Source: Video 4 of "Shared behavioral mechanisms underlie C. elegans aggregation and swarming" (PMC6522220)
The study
The authors film groups of worms feeding on a thin lawn of E. coli OP50, track individuals, and build agent-based models to look for individual behavioural rules behind group behaviour. They compare npr-1(ad609) loss-of-function mutants with the laboratory strain N2.

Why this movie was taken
It shows one manually chosen cluster exit event of an npr-1 worm (strain from the linked figure legend). About 40 young adults are on the plate. Most carry GFP in the pharynx only (shown cyan), so each cyan mark is a pharynx, not a whole body. One to three worms per experiment instead carry RFP in the body wall muscle (red), showing the whole body. The two colours were recorded simultaneously at 9 Hz with a 1.25x objective. Printed clock: 1879.44 to 1919.33 s. Inset: midbody absolute speed (µm/s) of the tracked red worm from -20 to 20 s; time 0 is when its head exits the cluster; the open blue circle marks the current frame. No scale bar is visible. The faint red vertical band at right is not explained.

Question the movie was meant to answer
How does an individual worm's speed behave around the time it leaves a cluster?

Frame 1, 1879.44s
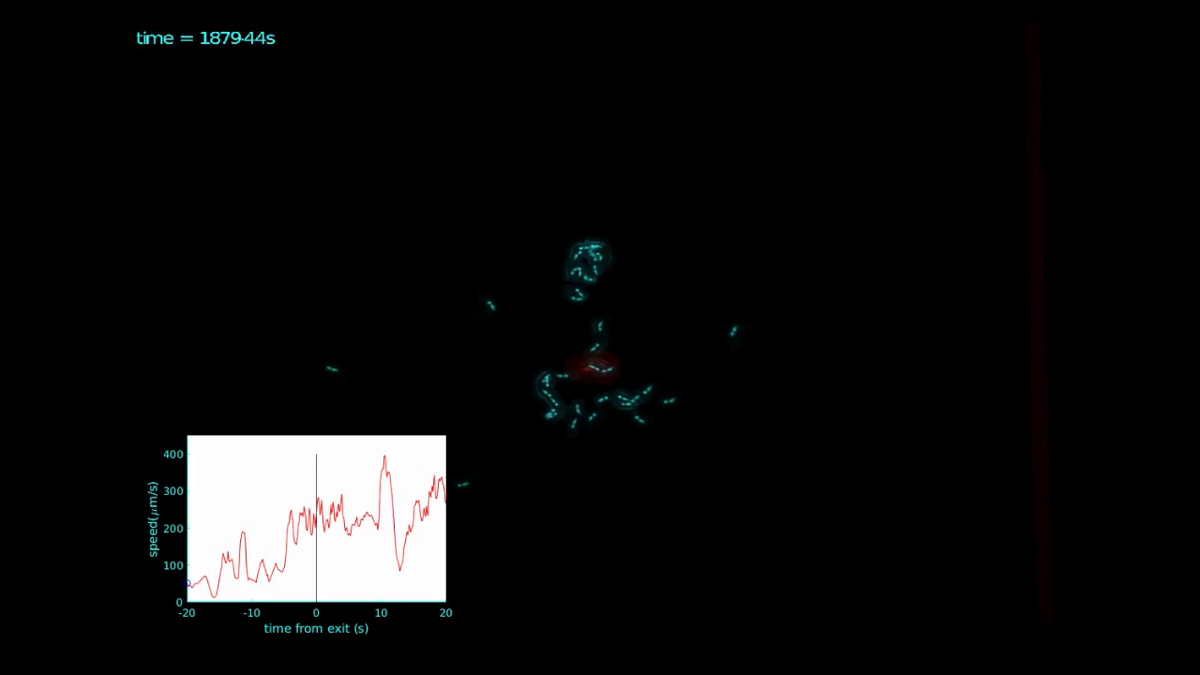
About 40 young adult *C. elegans* are feeding on a thin lawn of *E. coli*. Each worm draws in bacteria with its pharynx, a muscular pump in the head, and crawls by passing dorsoventral bends along its body wall muscle. From other work, the neuropeptide receptor NPR-1 restrains a sensory circuit centred on the RMG neurons, which integrates oxygen, pheromone and other cues. Without it, worms move fast on food when alone, avoid high oxygen and aggregate. Clusters also lower oxygen locally, so crossing their edge probably changes what a worm senses. The experiment asks whether speed changes as a worm leaves its neighbours.

The population is already strongly aggregated: many pharynges, some resolved as paired bulbs, crowd into a compact upper cluster and a looser, branching group below, while only a few worms are solitary. GFP-worm bodies are essentially unmarked, so apparent gaps may be occupied and contacts are partly inferred.

The RFP-muscle worm lies between these groups, with neighbours' pharynges overlapping its diffuse signal, consistent with close contact. Twenty seconds before its head exits, its midbody moves at only about 50 µm/s. Slow movement fits a worm remaining among neighbours, although crowding could also physically hinder it.

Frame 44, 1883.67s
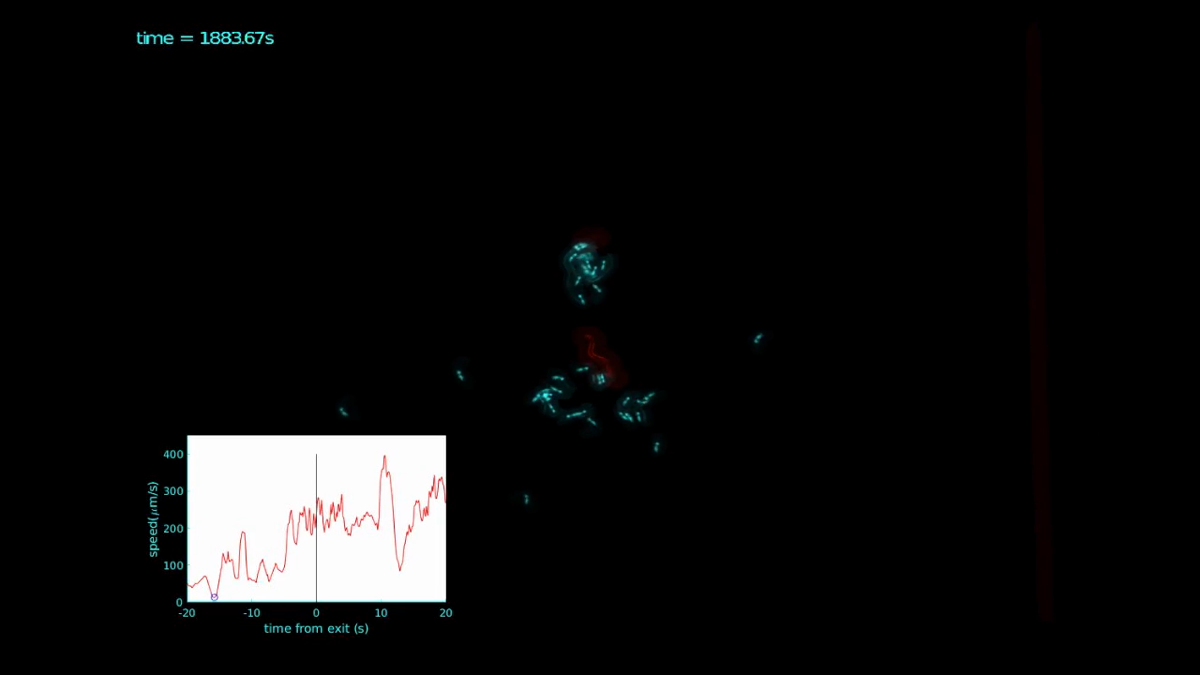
The RFP-muscle worm between the groups reorganises its posture while hardly travelling. Its compact, curled body opens into a shallow S, with one end reaching into the gap toward the upper cluster and the other still among several side-by-side pharynges. Midbody speed rises to about 70 µm/s, then falls to about 15. Such a near-stop could be a pause or a switch between forward and backward crawling, which absolute speed cannot distinguish.

Solitary neighbours meanwhile cover from about half to more than a full body length, so the stillness is not plate-wide. This fits npr-1 worms being fast alone and slow in contact, though crowding may also hold the body back. The clusters stay fluid: the lower group gathers into separate knots, and a worm from the gap apparently joins the upper cluster.

Only this worm shows RFP in the pattern of body wall muscle, and its small displacement fits the inset. A diffuse patch beside the packed upper cluster has no muscle pattern and appears in a single step, so it is probably a display effect rather than a second marked worm.

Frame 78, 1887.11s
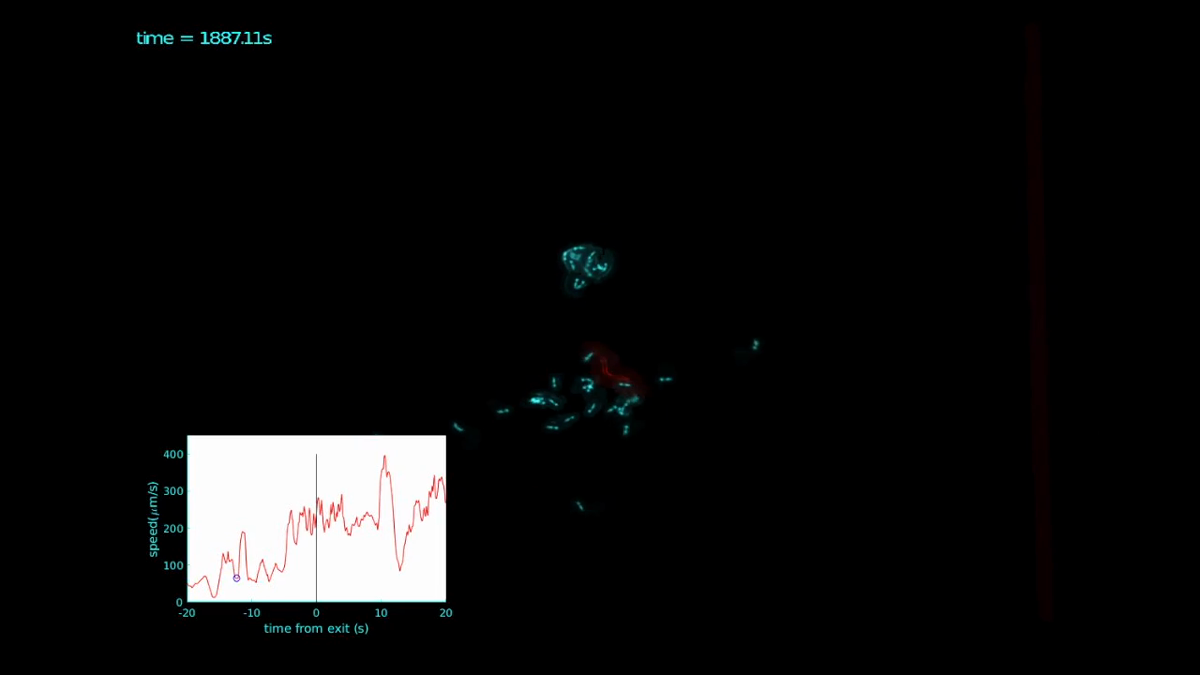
The RFP-muscle worm resumes crawling, but along the lower group rather than out into the open. Its midbody climbs from near zero to about 100-130 µm/s, holds for a second or two, then drops to about 65. The body withdraws from the gap and slides roughly a third of its length toward the right-hand knot, where pharynges overlap its leading end. That end had been the rear if the worm was reaching forward earlier, so the near-stop was possibly a reversal; without a marked head, I can't tell. Movement well before exit shows that contact does not abolish crawling.

Neighbours also rearrange: one worm's pharynx moves out on the left of the lower group and another on the right, while the upper cluster stays compact. Their unmarked bodies may still touch others.

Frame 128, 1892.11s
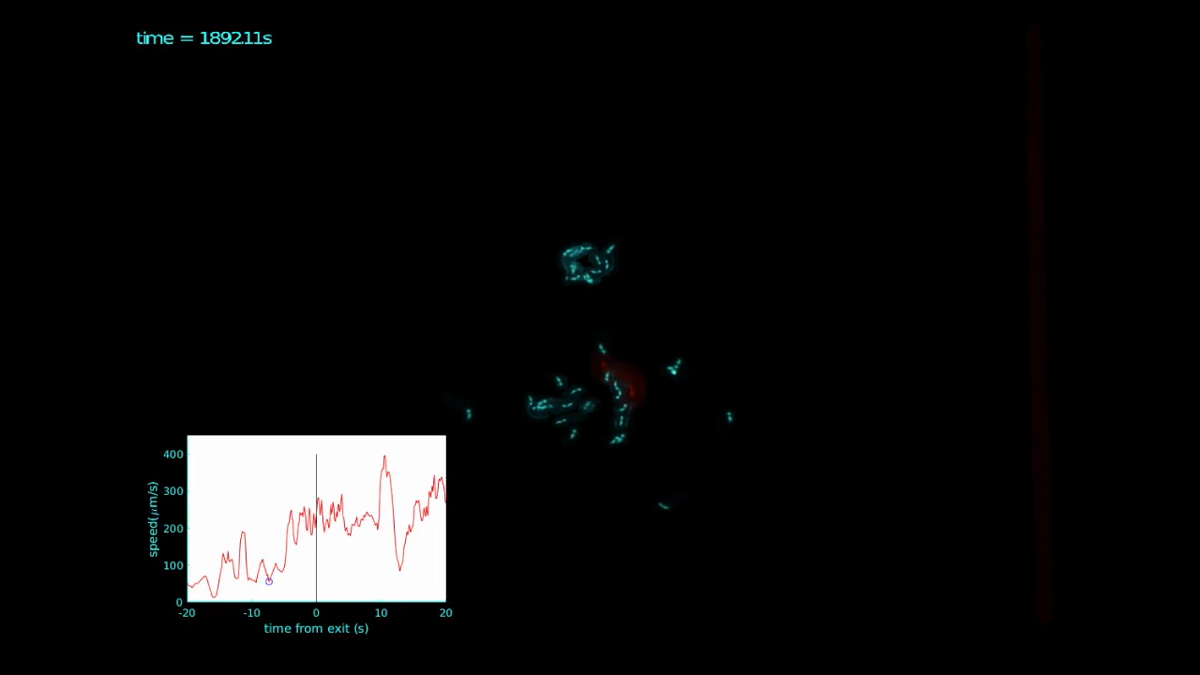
The RFP-muscle worm stays with its neighbours, and its crawling comes in bursts rather than building steadily. Midbody speed jumps to about 190 µm/s for roughly a second, drops to about 60, rises to about 110, and is now near 55, 7 s before exit. Travel is small: the S-shaped body settles into an arc beside pharynges that have lined up in a column, consistent with bodies lying side by side. The burst reaches nearly the speed plotted around exit, so this worm can move fast while in the group. Contact may therefore shorten runs or provoke pauses and reversals, though direction remains unreadable.

Traffic runs both ways: one neighbour leaves past the RFP worm and meets the worm that had moved out on the right, another pushes its head into the gap, and the worm that had moved out on the left turns round and rejoins its knot, so that departure was only an excursion. In the upper cluster, pharynges rearrange into a ring, perhaps around unmarked bodies, while one head projects from its rim.

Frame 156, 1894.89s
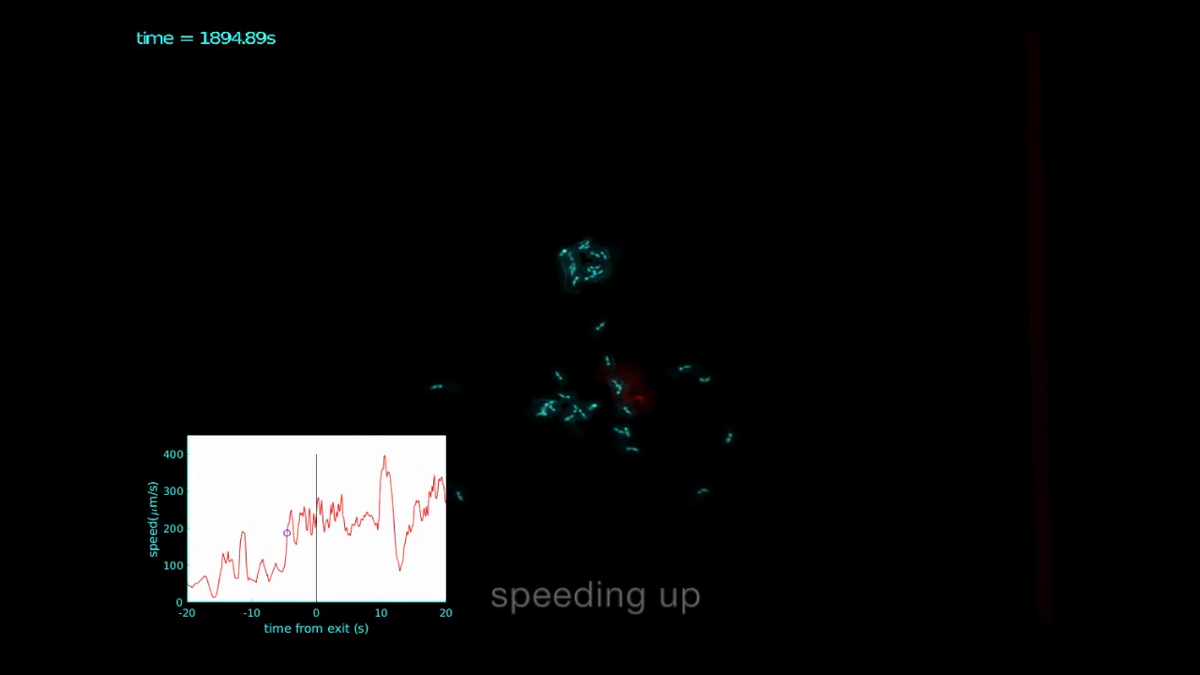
The RFP-muscle worm switches from halting movement to fast crawling while still beside its neighbours. Midbody speed rises to about 105 µm/s, slips to about 80, then more than doubles within half a second to about 185, the moment the authors caption "speeding up". The body draws in from the gap and pushes its opposite end outward, away from the pharynges. Unlike the earlier burst, the plotted speed then stays mostly above 150 µm/s through exit, 4.5 s away.

Acceleration therefore precedes the marked exit, so full separation is not its trigger. Neighbours loosen at the same time: the column of pharynges beside this worm thins and spreads at its lower end. Fewer contacts or rising oxygen at the edge could promote faster crawling, or it may simply be freed mechanically; the order of cause is unresolved.

Meanwhile the neighbour that had pushed its head into the gap keeps going toward the upper cluster, while the left knot tightens and the two worms that met to the right separate. The head projecting from the upper cluster no longer protrudes, so some outward reaches continue into open lawn and others are withdrawn.

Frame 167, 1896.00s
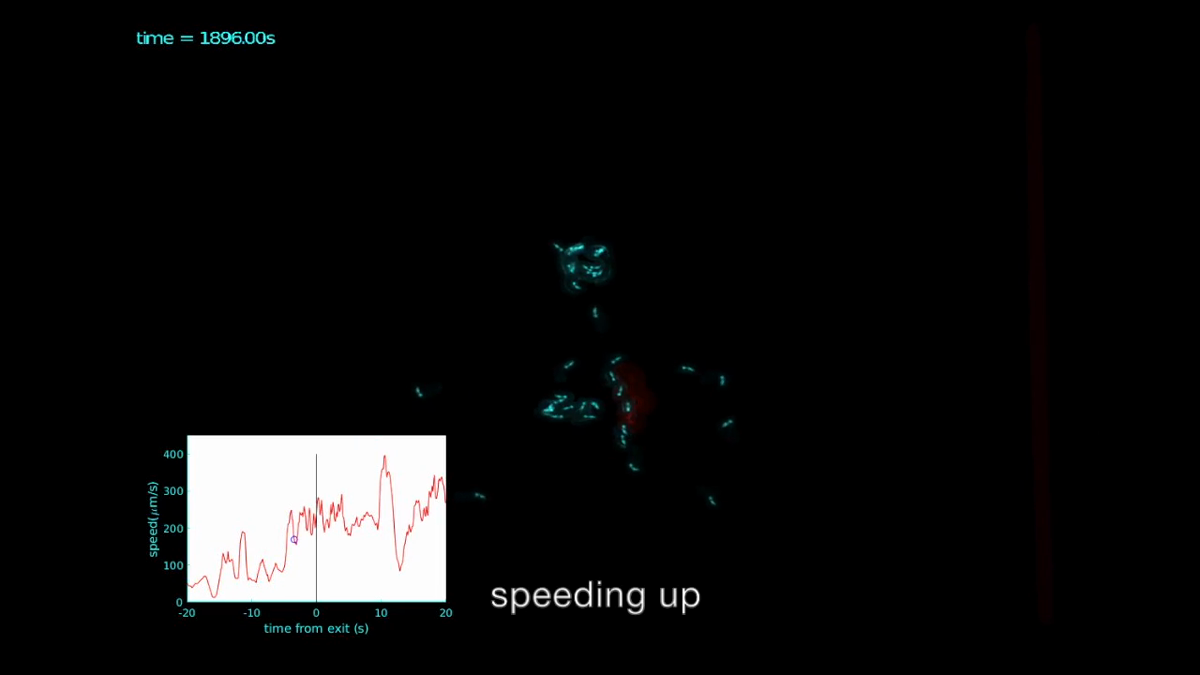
The RFP-muscle worm now crawls fast while still running alongside its neighbours. Midbody speed climbs to about 245 µm/s by 4 s before exit, then slips to about 165, above nearly all of its earlier values except the brief burst. The body stretches from a compact arc into a gently curved band, its lower end sliding down beside a line of pharynges. The brief dip could be one phase of the body wave or a bump against a neighbour; it does not return the worm to halting movement.

Those neighbours re-form a single file along its flank, so the loosening I noted just before was transient and is weaker as a cause. An internal change of state or edge cues such as oxygen remain possible, but neither is measured.

Solitary neighbours travel roughly a quarter body length meanwhile, so this worm's pace probably approaches theirs before it separates. The neighbour that set out through the gap crawls on toward the upper cluster, where another head now protrudes.

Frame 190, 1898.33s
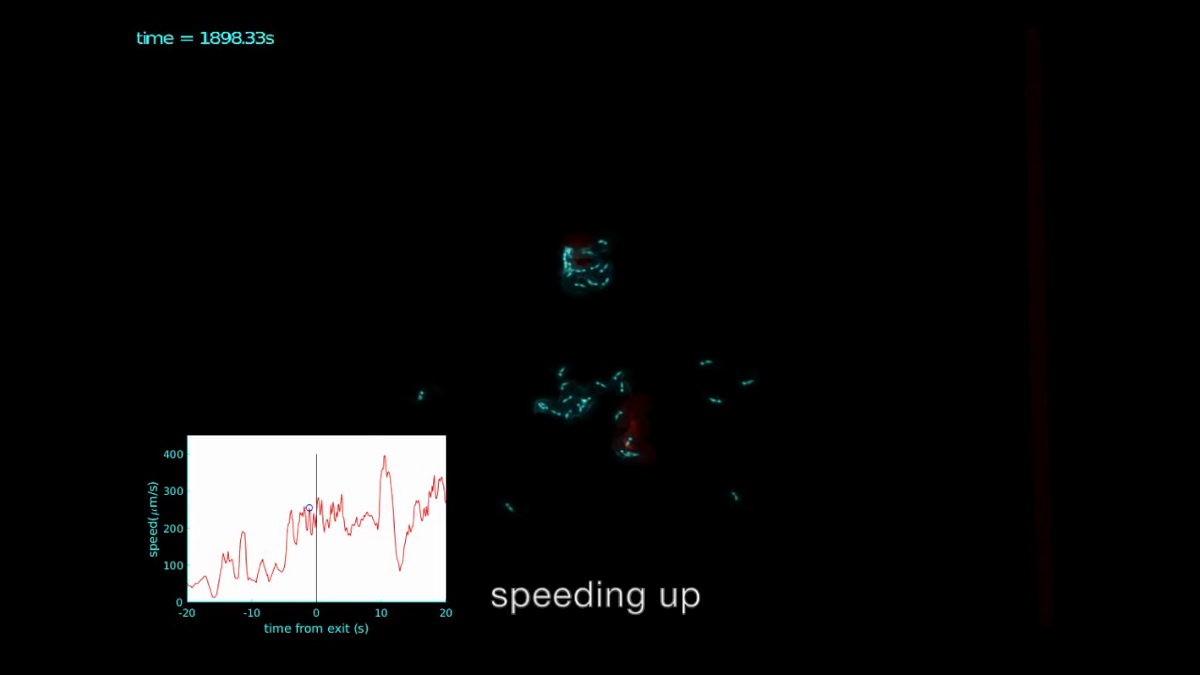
The RFP-muscle worm sustains its run and slides about half a body length out along its neighbours, toward open lawn. Midbody speed climbs from about 165 to 250 µm/s, dips near 195, and is back at about 255, 1 s before exit. The lower end leads and now bends outward, so it is probably the head.

The single file breaks up around this worm: its upper members shift toward the left knot and bridge to it, while a few pharynges stay at the leading end, where a worm that had slipped out of the file's lower end turns back in. Contact therefore persists during fast crawling; reduced crowding behind may help, but the speed rise came first.

The neighbour that crossed the gap has now joined the upper cluster, so a worm has passed directly from one group to the other while this one was still leaving.

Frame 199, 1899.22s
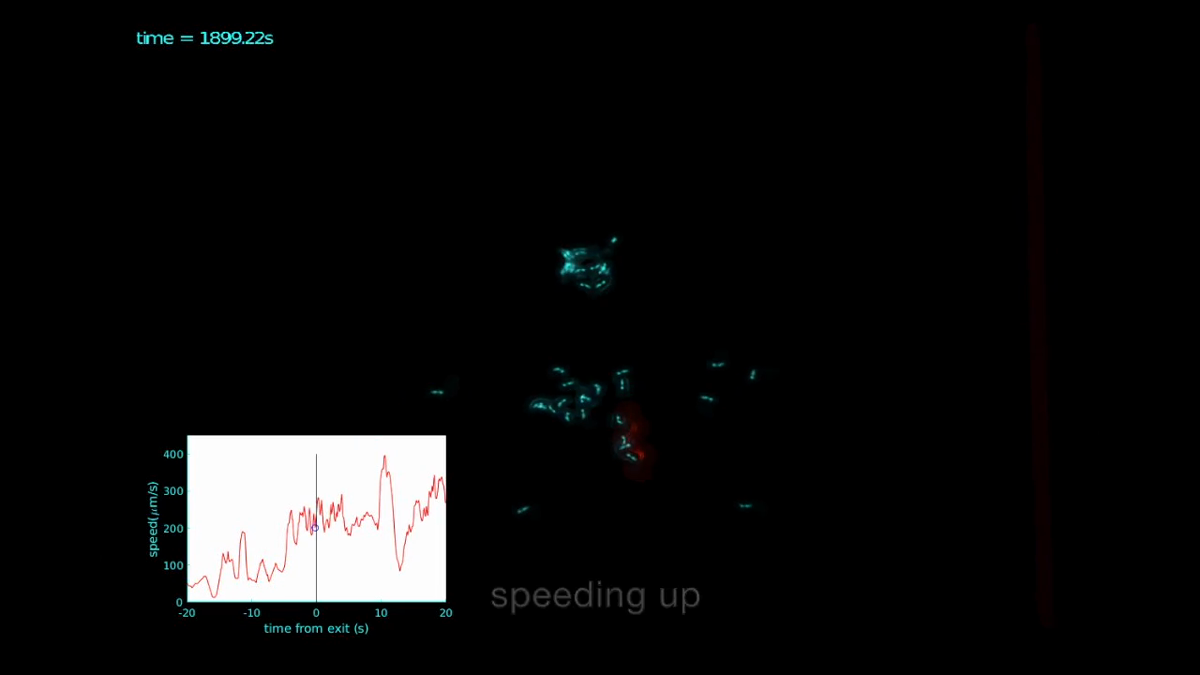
The RFP-muscle worm is on the point of leaving: its leading end, probably the head, pushes past the last neighbouring pharynges onto open lawn while its rear still lies beside the group. The body advances roughly a quarter of its length. Midbody speed dips from about 255 to 185 µm/s, recovers to about 235 and is near 200 just before the marked exit, so the head emerges during an already fast run, without a surge at the boundary. Such fluctuations probably reflect body bends or contacts.

A solitary worm approaching from the left covers a similar distance, so this worm now crawls at about a loner's pace despite remaining contact. This favours a switch in locomotor state before exit, although edge cues such as oxygen could have reached its head earlier.

A head also extends from the upper cluster's rim.

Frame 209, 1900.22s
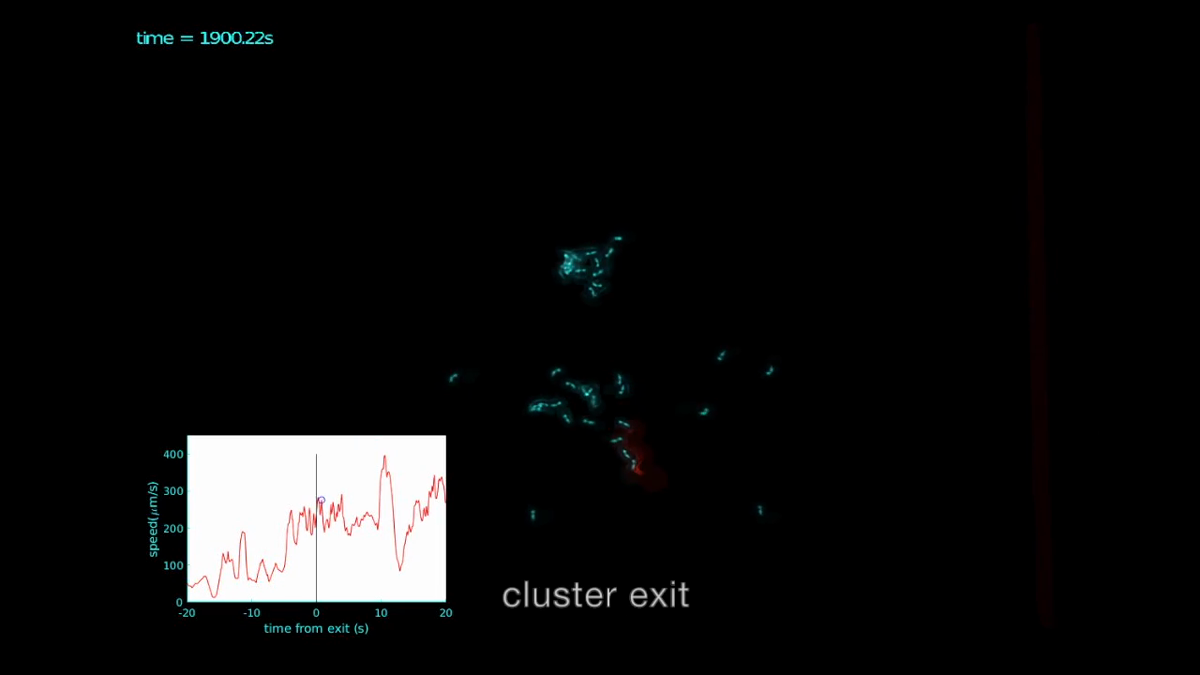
The RFP-muscle worm carries its run across the cluster edge: its leading end is now on open lawn, while its rear and middle still lie beside neighbours' pharynges. Midbody speed rises from about 200 to 280 µm/s as the head exits, dips to about 230 and returns to about 275. I described no surge at the boundary, but there is a modest rise just after it, only slightly above the pre-exit peaks of about 255. Exit therefore adds little to the earlier acceleration, supporting a switch made inside the group.

The departure is not a clean break. Two neighbouring pharynges advance along its flank in the same direction, so these worms are probably crawling alongside or following, perhaps guided by contact. Touch alone therefore does not stop fast crawling.

A loner on the left covers about a quarter body length, a similar pace. At the upper cluster's lower rim, pharynges turn outward and the ring opens, while its remaining members stay packed.

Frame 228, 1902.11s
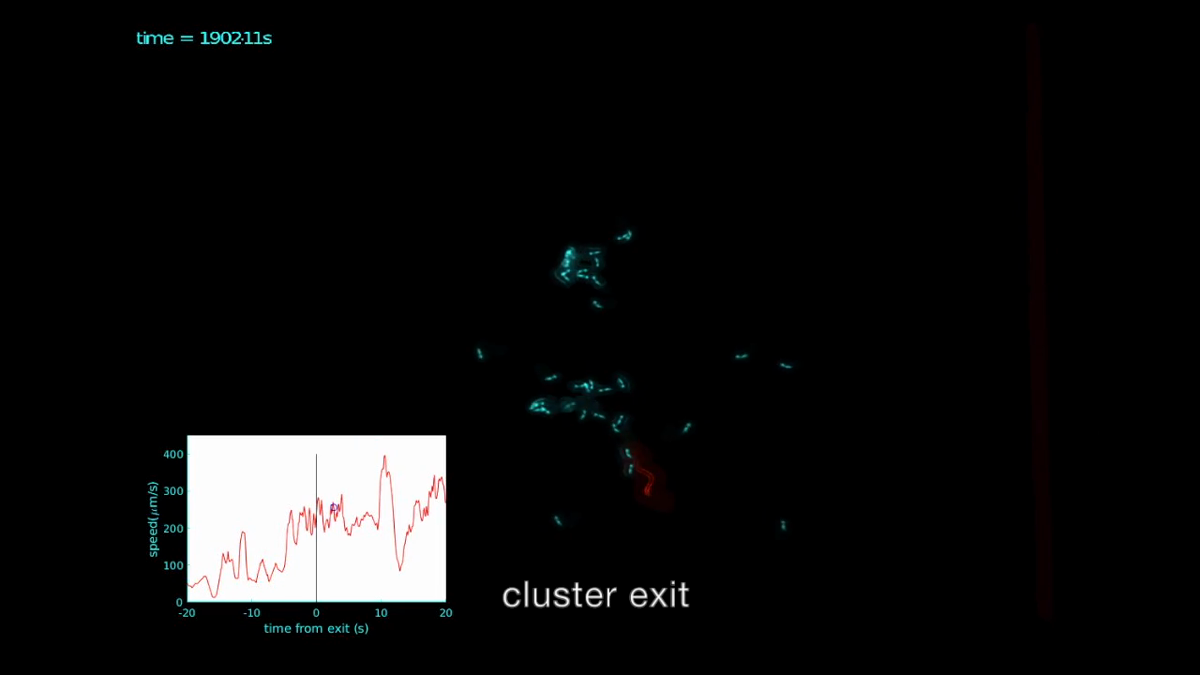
The RFP-muscle worm keeps running and draws most of its body out of the group, so the fast state persists as contacts fall away. Midbody speed falls from about 275 to 190-200 µm/s within a second, then recovers to about 260, staying in its pre-exit range. Losing neighbours therefore adds no clear acceleration. The body throws a pronounced bend as it advances roughly a third of its length, so the dip may be a phase of the undulation or drag against a neighbour.

I suggested that two neighbours were following, but their pharynges now stay almost still beside its rear half while it slides past. Collective departure is thus unsupported, and those two stay in place while the exiting worm runs, despite touching it. That favours a difference in individual state over local crowding alone, though their oxygen exposure could also differ.

In the upper cluster, one pharynx separates from the lower rim and two now project together at another edge, though their unmarked bodies may still touch it.

